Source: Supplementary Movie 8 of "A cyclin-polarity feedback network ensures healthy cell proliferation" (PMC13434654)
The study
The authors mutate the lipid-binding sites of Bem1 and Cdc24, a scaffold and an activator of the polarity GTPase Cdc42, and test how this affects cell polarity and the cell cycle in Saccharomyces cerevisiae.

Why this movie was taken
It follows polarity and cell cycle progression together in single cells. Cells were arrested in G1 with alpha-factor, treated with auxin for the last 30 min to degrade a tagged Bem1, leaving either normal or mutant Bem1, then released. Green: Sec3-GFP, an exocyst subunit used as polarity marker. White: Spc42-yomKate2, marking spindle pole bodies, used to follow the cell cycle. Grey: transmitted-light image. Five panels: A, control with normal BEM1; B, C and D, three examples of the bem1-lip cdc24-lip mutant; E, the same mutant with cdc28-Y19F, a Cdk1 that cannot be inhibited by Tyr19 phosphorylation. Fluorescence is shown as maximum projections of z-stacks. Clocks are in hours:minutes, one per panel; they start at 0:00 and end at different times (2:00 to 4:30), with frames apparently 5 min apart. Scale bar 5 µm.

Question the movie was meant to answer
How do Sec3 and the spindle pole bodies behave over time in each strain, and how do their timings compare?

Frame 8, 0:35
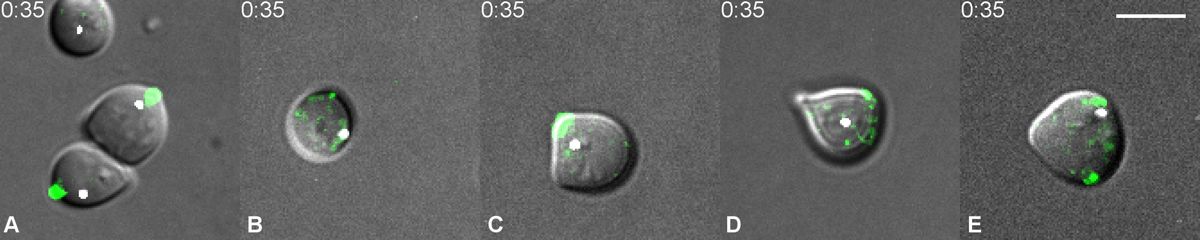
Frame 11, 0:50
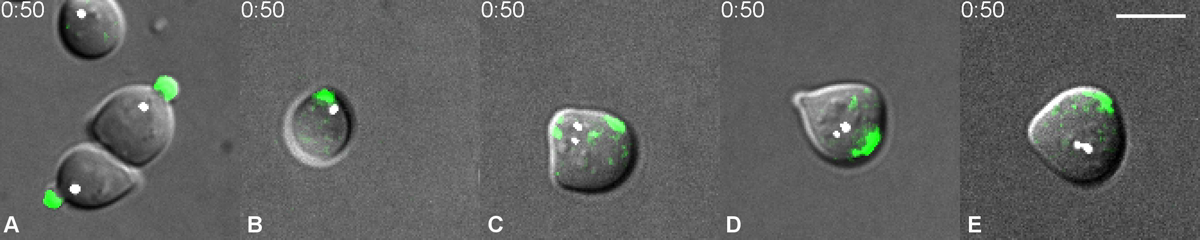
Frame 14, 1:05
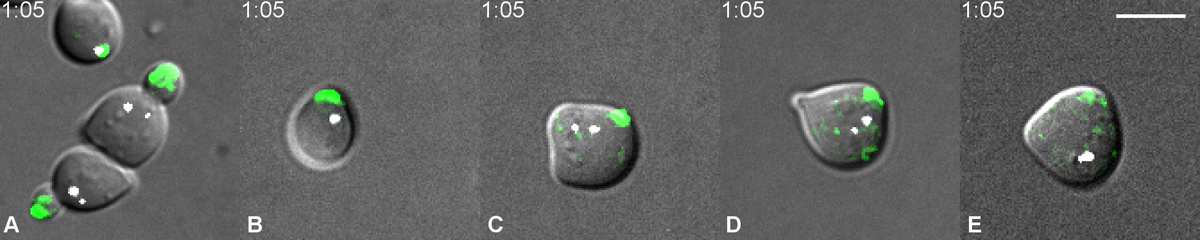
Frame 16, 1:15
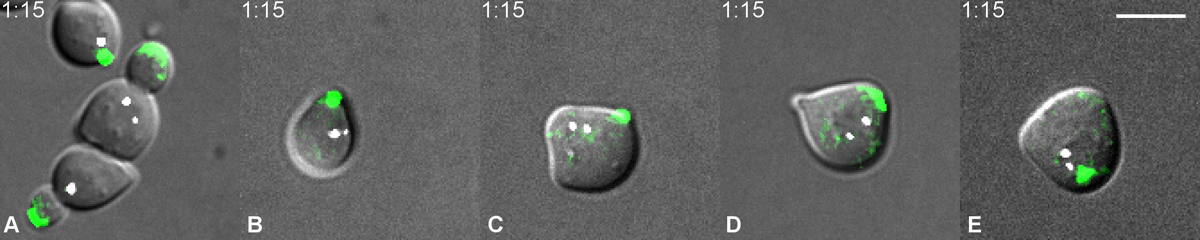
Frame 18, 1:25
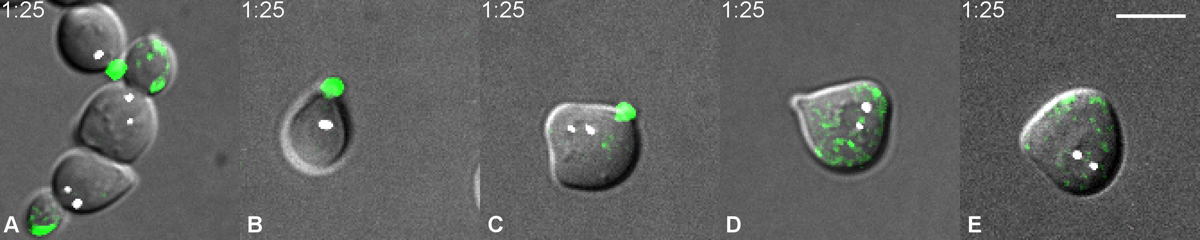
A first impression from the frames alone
C's mother appears to return to a polarity site it abandoned about 2.5 h earlier. Seen: C's first strong Sec3 patch (about 0:15-0:35) lies at the shoulder opposite the later bud and fades at 0:45-1:00, leaving small remnants, while the other shoulder wins and buds. After division, the new Sec3 zone at 3:10 forms at what looks like the same shoulder and stays there to 4:30. The bud and angular outline act as fixed references, so rotation is unlikely. The notes described both patches but did not link them. Inference: a losing Cdc42 site may leave a lasting mark (landmark protein, wall or lipid domain, septin remnant, or curvature) that weak feedback later falls back on. The alternative is simple bias from corner geometry, or the far pole as a bipolar-type site.

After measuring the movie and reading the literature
Yeast polarity returns to a previously abandoned corner
In one mutant yeast cell, the growth machinery left a corner that bulged under it, built a bud elsewhere, and after division gathered again at that same corner, but one cell cannot tell memory from a standing preference for that place.

What cannot be decided comes first. Whether a lost polarity site leaves a mark needs many cells and landmark mutants; this movie offers one suitable cell, and none of the four other movies opened offers another.

In that one cell (panel C, 1 of 1), the first reader's observation holds. Soon after release from pheromone, Sec3 gathers at the upper-left shoulder (0:10-0:40) and leaves, and a bud forms at the upper-right shoulder. After division a new Sec3 zone appears at the upper-left shoulder from 2:50, is clear at 3:10 and lasts to 4:30. With frames registered on the lower part of the mother, the patches lie at 148 and 151 degrees, and the neck reference moves by about 1 degree. Unregistered angles and arc lengths agree less tightly, so "same shoulder" is the safe wording. In between, visible Sec3 there falls to almost nothing for about an hour.

The first reader missed that the shoulder bulged by about 0.75 µm during and shortly after the first attempt, slowed while Sec3 was in the bud, and grew again when Sec3 returned. The growth was broad, and one flank kept expanding in the gap, so it is not a clean local switch. Still, the corner used as a fixed reference was partly formed during the first attempt.

The cause is untested. I favour a standing preference. The left side held 59% of the Sec3 signal at time zero, and in 2 of 2 unbudded cells (D, E) Sec3 hops between sectors and back within one cycle. Those returns also fit a short memory, so they do not settle it. Chance is not small if few corners are available. One panel A mother and the Movie 1 control re-polarise beside the old neck; C's mother also keeps signal at its neck, though mother and daughter contributions cannot be separated there.

The paper reports the first patch as an unsuccessful attempt. Fig. 1a shows within-cycle hopping. Fig. 2b stops before the second patch consolidates, and Supplementary Fig. 5 plots second-cycle times, not places. I found no report of the return. The nearest known result is fission yeast growth memory through Rax1/Rax2; loss and relocation of polarity sites are also known.

Verdict: a real return to a shoulder in one cell, modest interest, mechanism open. The test is to map lost and next-cycle sites across many mutant cells, with and without Rsr1 or Rax2, and without pheromone.

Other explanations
1. Mark left by the lost site (Rax1/Rax2-like protein, wall or lipid domain, or the bulge itself): about 15%. For: the shoulder grew under the first patch, the registered angles agree within 3 deg, growth memory exists in fission yeast. Against: one cell, no marker imaged, no visible Sec3 for about an hour, signal favoured that side before the attempt.
2. Coincidence: about 15-20%. Uniform placement in the projected outline outside the neck gives roughly 10% for a match within 15 deg (30/310, my estimate); if only two or three corners are available it is 30-50%.
3. Distal or bipolar-type pole, used independently each time: about 10%. For: Movie 5's one mutant mother buds far from its old neck. Against: the supplement lists MATa strains in the part I read, where axial budding is expected, and C's site is about 97 deg from the neck, not opposite. I did not look up this exact strain.
4. Rotation or projection artefact: under 5%. Registration and neck argue against it; a maximum projection cannot exclude a depth difference.

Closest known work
Nearest: PMC13741952 (opened by keyword). Fission yeast ends that grew in one generation grow first in the next, through growth-dependent Rax1/Rax2; it cites the same proteins as cross-generation bud-site markers in S. cerevisiae. Same: growth history biases the next site. Differs: normal cell ends, many cells, mechanism shown. Left as new here: one budding-yeast mother re-polarising at the shoulder of a failed attempt.
PMC4728132 (opened by keyword): a winning polarity site can oscillate or vanish, "leading to polarization elsewhere". Same: site abandonment. Differs: no return after division in the passage read.
PMC5536948 (opened by keyword): induced Cdc24 sites persist or are lost to a competitor. Differs: optogenetic, rsr1-null diploids.
PMC3582507 (abstract only): haploids place the new site next to the division site; C's shoulder zone differs.
PMC3577668 (abstract only): spatial cues in diploid daughters.

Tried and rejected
Angles about the moving mother centroid gave an apparent 10-15 deg shift; registration reduced it to 3 deg, as shoulder growth moves the centroid. The curvature test failed because the maximum jumps to the neck after budding. Radii from per-frame circle fits were unstable and replaced by a fixed centre. A persistent visible Sec3 remnant was rejected. My earlier statement that the rest of the outline stayed still was too strong: 120, 180 and 330 deg also grew. Movie 2: attempts 2 and 3 are about 30 px apart with drift uncorrected, weak support only. Movie 10 has no polarity marker; 2 of 2 mutant cells there also swell at a shoulder.

